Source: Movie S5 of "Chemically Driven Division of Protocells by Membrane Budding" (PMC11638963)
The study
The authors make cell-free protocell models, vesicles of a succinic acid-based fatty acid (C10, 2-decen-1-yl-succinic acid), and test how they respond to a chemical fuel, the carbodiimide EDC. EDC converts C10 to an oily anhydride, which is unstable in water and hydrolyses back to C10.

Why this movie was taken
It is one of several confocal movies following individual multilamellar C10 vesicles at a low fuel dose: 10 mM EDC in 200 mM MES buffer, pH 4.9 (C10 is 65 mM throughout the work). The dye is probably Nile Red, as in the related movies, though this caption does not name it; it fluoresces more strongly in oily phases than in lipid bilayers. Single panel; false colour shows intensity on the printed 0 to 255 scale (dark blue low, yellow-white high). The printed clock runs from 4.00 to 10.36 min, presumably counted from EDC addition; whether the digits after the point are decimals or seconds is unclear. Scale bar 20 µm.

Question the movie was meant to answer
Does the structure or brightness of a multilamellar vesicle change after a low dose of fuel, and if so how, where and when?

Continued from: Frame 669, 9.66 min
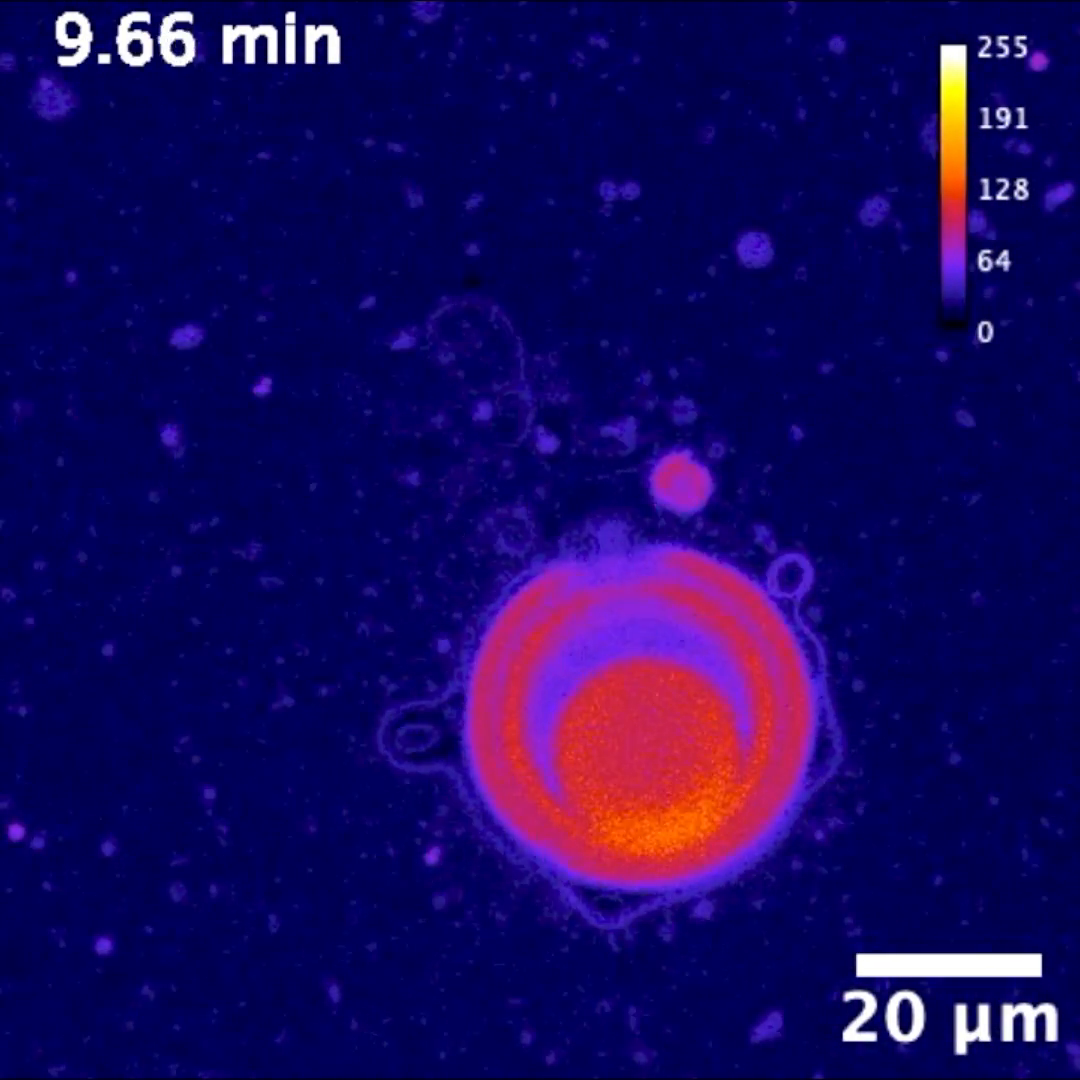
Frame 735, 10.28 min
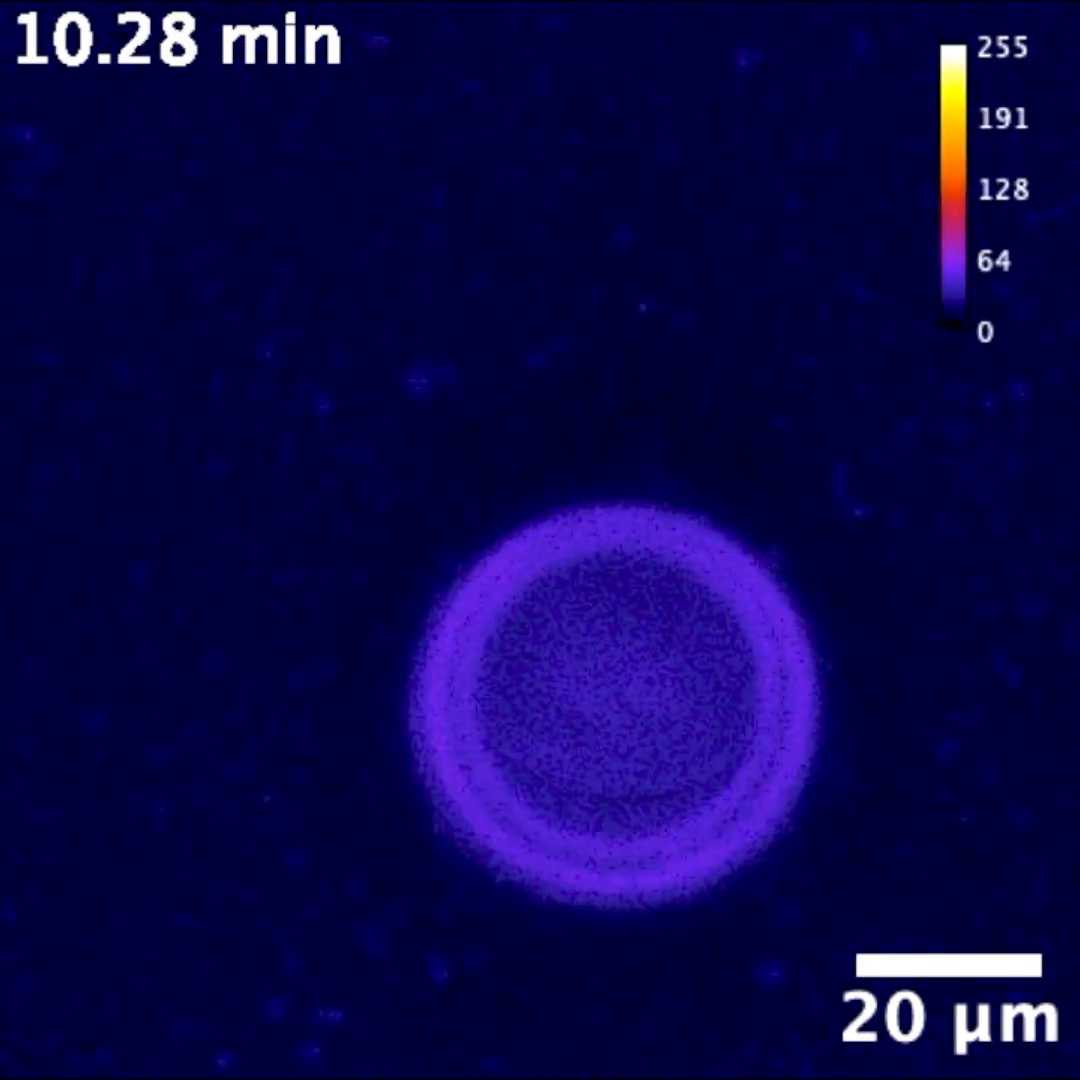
The vesicle probably keeps its ball-within-shell form, although the inner body has disappeared from view. As the whole section narrows from 37 to 33 µm, the inner body narrows and its contact with the wall brightens, while a blurred round vesicle stands on the shell at the weak zone. The section then widens to 49 µm, where the inner body spans about 28 µm and a thin dim crescent parts it from the wall.

By 10.28 min the section is about 44 µm wide and its centre holds only weak signal, although the inner body was sharp about 1 s before in a 46 µm section. Earlier 44 µm sections contained a 20 to 27 µm body, so the focus has probably crossed the equator and passed an inner body that lies nearer the other side. Dissolution within a second is unlikely, and no fragments appear.

Shell and neighbours dim together here, as a deeper section would produce, so anhydride hydrolysis need not be invoked for this drop. Before it, the slow fading goes on: in 49 µm sections near 10.1 min, shell, inner body and gap are all dimmer than at the same width near 9.4 min, the gap by about a fifth. The shell looks continuous at this new depth, so its weak zone is local. Spare membrane, last seen as folds and a finger, is no longer resolved.

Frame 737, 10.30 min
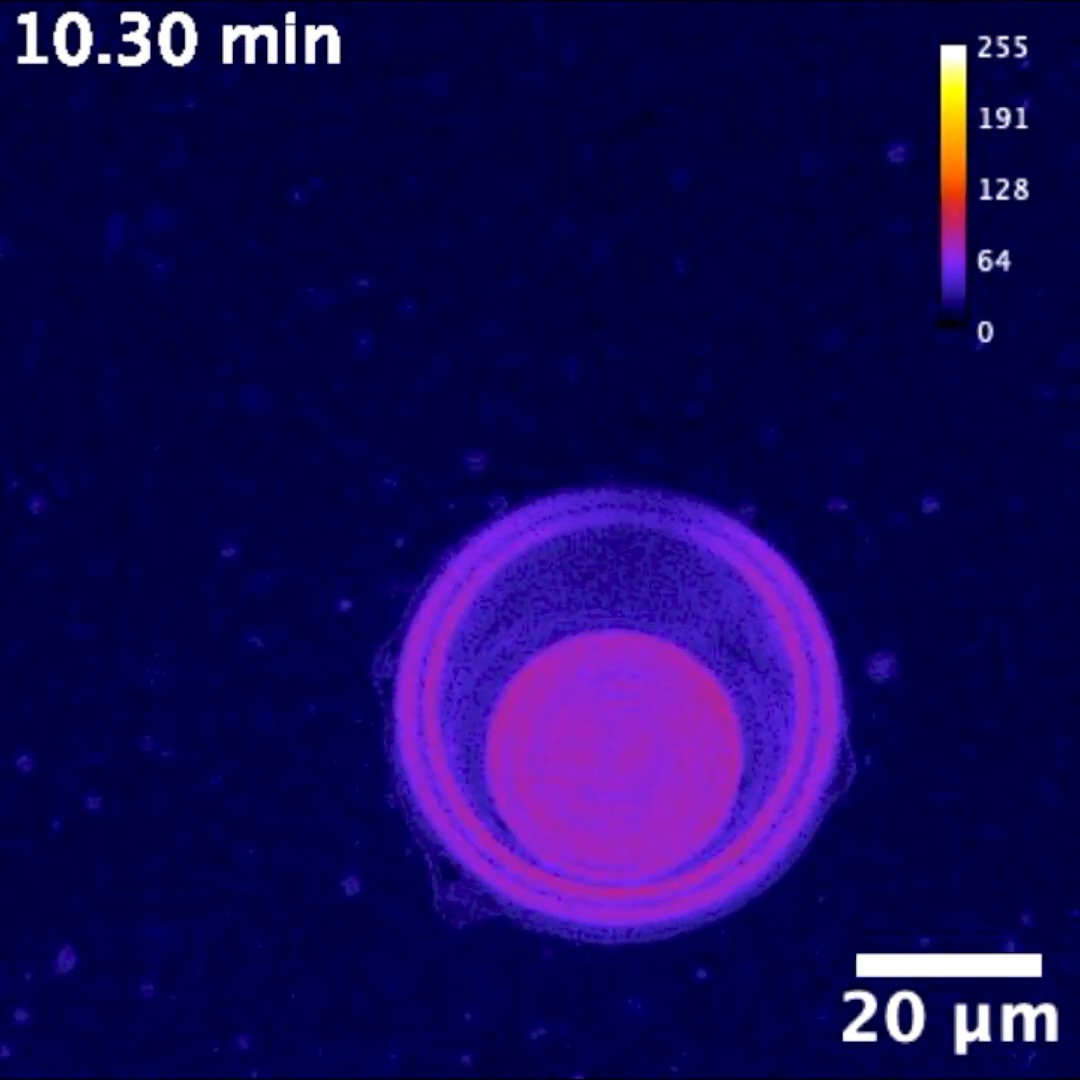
The vesicle still holds its inner body: within about 1 s it is back as a sharp, dye-rich sphere about 28 µm wide, inside a shell about 49 µm wide. Lamellae could not dissolve and rebuild that fast, and swelling from 44 µm would need roughly 30% more volume. The focus has therefore returned toward the equator, which confirms the earlier disappearance as a depth effect. Shell and neighbours sharpen and brighten together, so fresh anhydride is not needed to explain the gain.

The inner body has nearly the same width as in the previous wide sections, and faint concentric texture still suggests nested lamellae. A thin dim crescent again parts it from the wall, so the two are closely apposed but not visibly joined at this depth. Sparse membrane arcs over it through the gap.

Both shell layers are weakest opposite the inner body. No large neighbour lies there at this depth, but one stood on the wall at the same place in the last shallow sections and could still shadow this level, so uneven packing is not established. Folds of slack outer membrane are resolved again, so that spare membrane was not lost.

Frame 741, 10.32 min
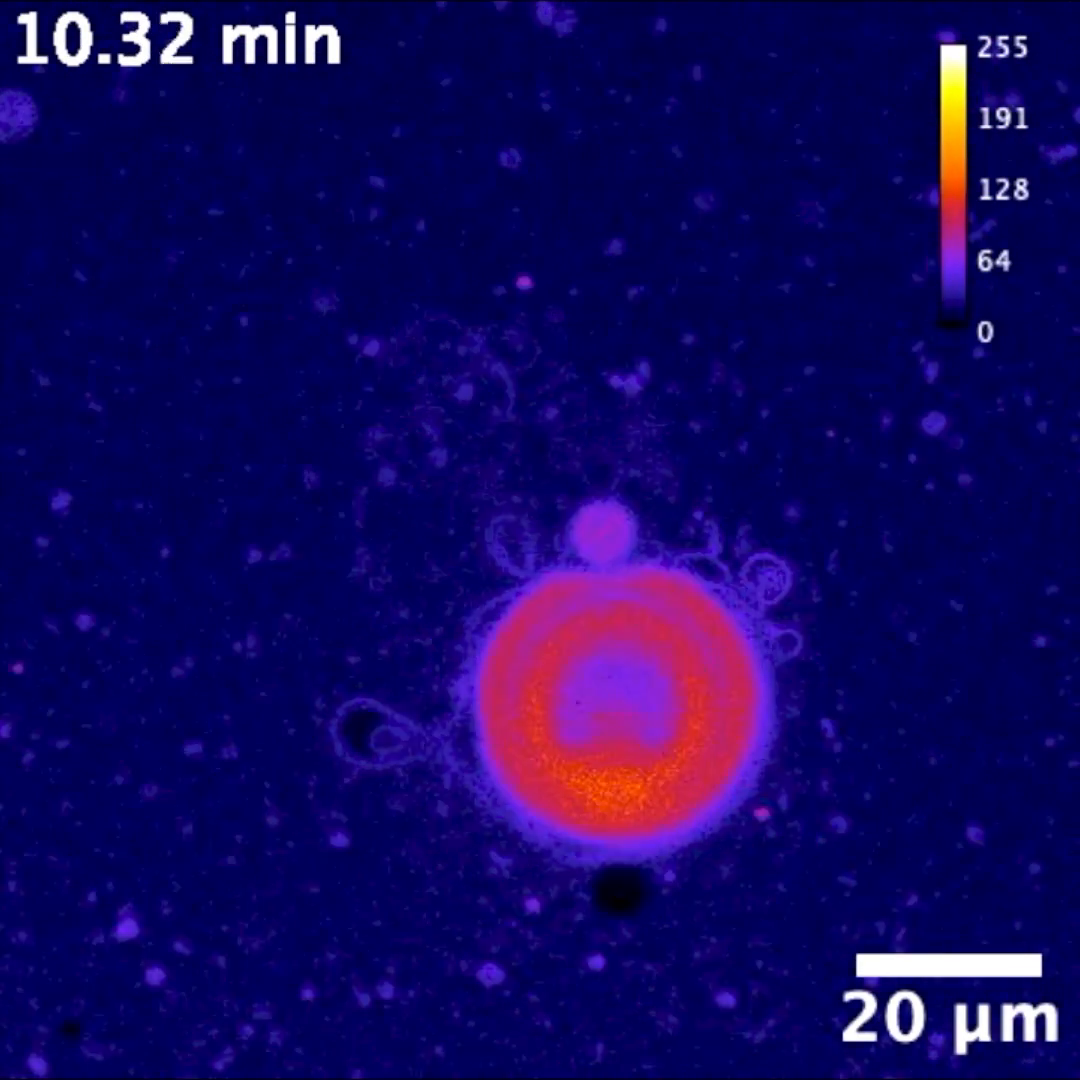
The vesicle keeps its ball-within-shell structure while its section narrows from about 49 to 32 µm within about 1 s. Real shrinkage would mean losing roughly 70% of its volume, and no burst or outflow is visible, so the focus has probably moved about 18 µm from the equator. There the inner body is only a small cap, merging with the wall where signal is strongest. Shell and surrounding particles brighten too, so depth and obliquely cut, tightly packed lamellae explain the gain better than fresh anhydride. Against earlier sections of nearly this width, the vesicle is still far dimmer: the shell holds about half its signal at 5.5 min and the gap about a third.

The finger, with a loop inside its head, the small surface loops and the 6 µm dye-poor pocket all return. This weakens the idea that the pocket drained, and shows that slack membrane still persists late in the movie. The wall-bound 7 µm vesicle again lies against the weak zone, as in earlier shallow sections. Its absence at the equator did not rule it out as the source of a shadow on the layers beneath it.

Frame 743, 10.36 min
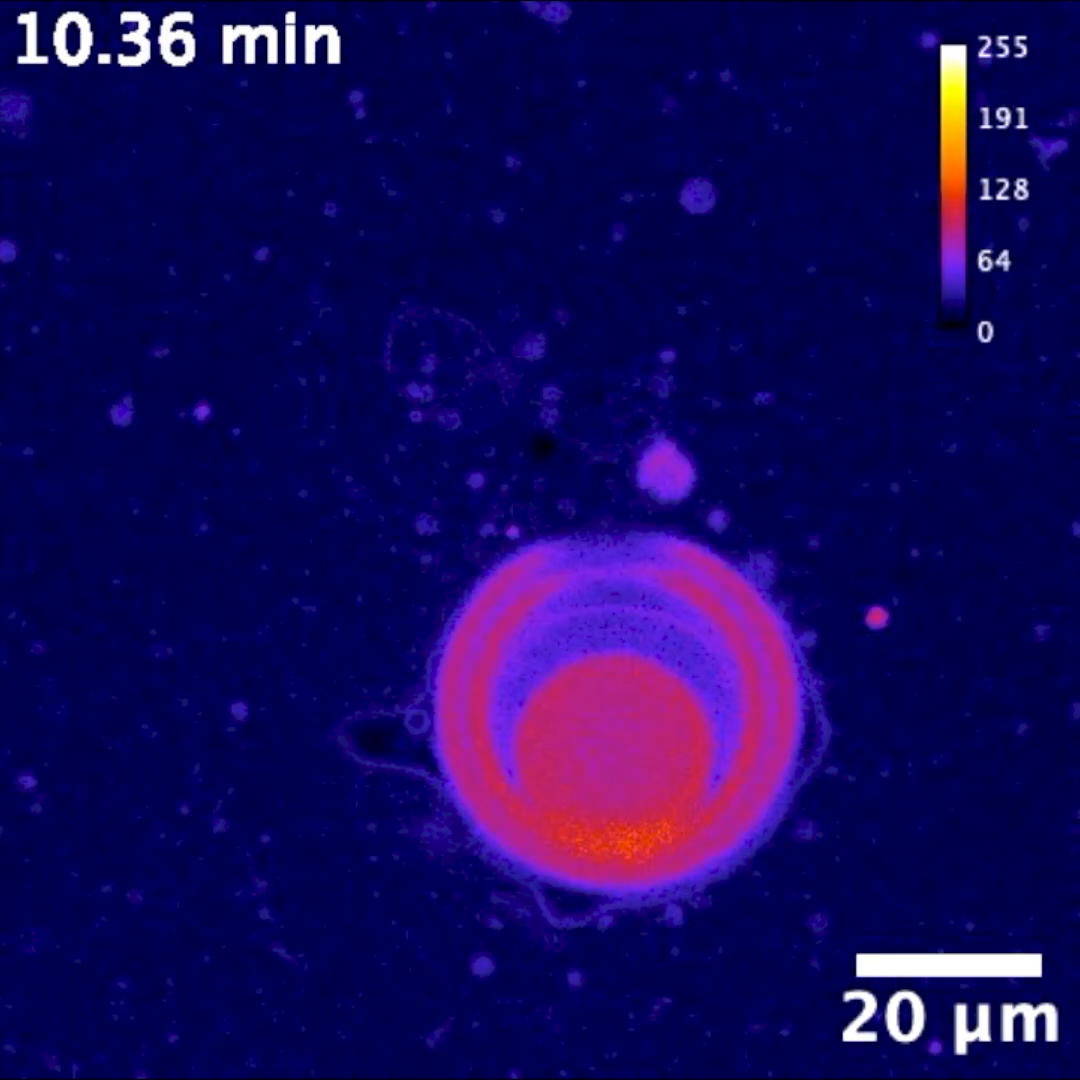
The vesicle ends the movie with its ball-within-shell architecture intact but much of its dye signal gone, most of all from the gap. Its section widens from 32 to about 40 µm within about 2 s, and the small cap of the inner body becomes a sharp sphere about 21 µm wide. Real growth would need nearly twice the volume, so the focus has probably moved back toward the equator. The dye-poor gap and its single arcing membrane return with it, and signal is again strongest where inner body and wall press together.

A section of the same 40 µm width near 4.2 min held a bright interior with no dye-poor gap. Since then shell and inner body have dropped to about 40% of their signal and the gap to about 18%. Even bleaching or depth cannot explain that contrast, so the gap has probably been hydrated or lost oil or lamellae.

Both shell layers stay dim over about 15 µm. The neighbour in focus is the free one; the wall-bound one stood at the dim zone 2 s earlier, so shadowing remains likely. Slack membrane persists as a flap with a dye-poor lumen, a small loop and a broad fold.

Without an unfuelled control, fuel is not proved to be the cause of the fading or the gap, and changes before 4 min are unseen.

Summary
C10 forms a multilamellar vesicle, and EDC turns some C10 into oily anhydride that hydrolyses back to C10. At about 4.2 min the interior is filled with dye-rich material beneath a slack outer membrane, which buckles and forms a finger 10 to 12 µm long. From about 4.5 min a dim band parts a bright core from the surrounding ring. By 6.2 to 6.4 min wide sections show a dense inner body, 28 µm across, against one side of a layered shell about 49 µm across, with a gap crossed by sparse membrane. Both sizes hold to 10.30 min; rapid width swings, such as 49 to 32 µm within about 1 s, are changes of focal depth. The inner body moves sideways and back at matched widths, so it slides inside the shell or the vesicle turns. Dye signal falls throughout, most in the gap. No bursting, fission or outflow from the vesicle is visible.

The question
Yes, brightness and internal contrast both change. Between sections 40 µm wide at about 4.2 and 10.36 min, shell and inner body fall to about 40% of their signal and the gap to about 18%. The gap starts as bright as the shell and ends at under half of it. The decline is gradual, and its excess in the gap recurs at every matched width, so neither depth nor even bleaching explains it. Water loosening sparse lamellae, or oil there hydrolysing, could. The shared part may be bleaching, but a vesicle in a related low-fuel movie of this study dims by about half from 2 to 9 min and later partly rebrightens, which bleaching alone would not predict; loss of transient oil would fit. Missing are a prefuel baseline, an unfuelled control and z-stacks.

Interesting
1. The gap clears while the compact layers on both sides keep their relative brightness. Selective clearing is well supported; hydration or oil loss as the cause is a guess. A water-soluble dye outside, together with Nile Red emission spectra, could tell water entry from oil loss.

2. The shell has a persistently dim zone roughly opposite the inner body, beneath a 7 µm vesicle seen on the wall in shallow sections. The gap darkens there too, so I favour shadowing over thinning, with moderate confidence. Thin-walled vesicles and fragments lie nearby from about 6.2 min; whether they came from this vesicle is unknown. Z-stacks and continuous tracking could test both.

3. Signal is strongest where inner body and wall meet. The lamellae may be pressed together or trap oil; I favour packing, with low confidence, because a thin dark crescent separates them near the equator. Bleaching one stack would show whether dye crosses the contact.

4. Slack membrane forms fingers and stalked loops without visible fission. Spare area is certain, fuel as its cause a guess. Unfuelled and osmotically matched vesicles, with fuel titration, could separate C10 insertion, water loss and pre-existing slack.

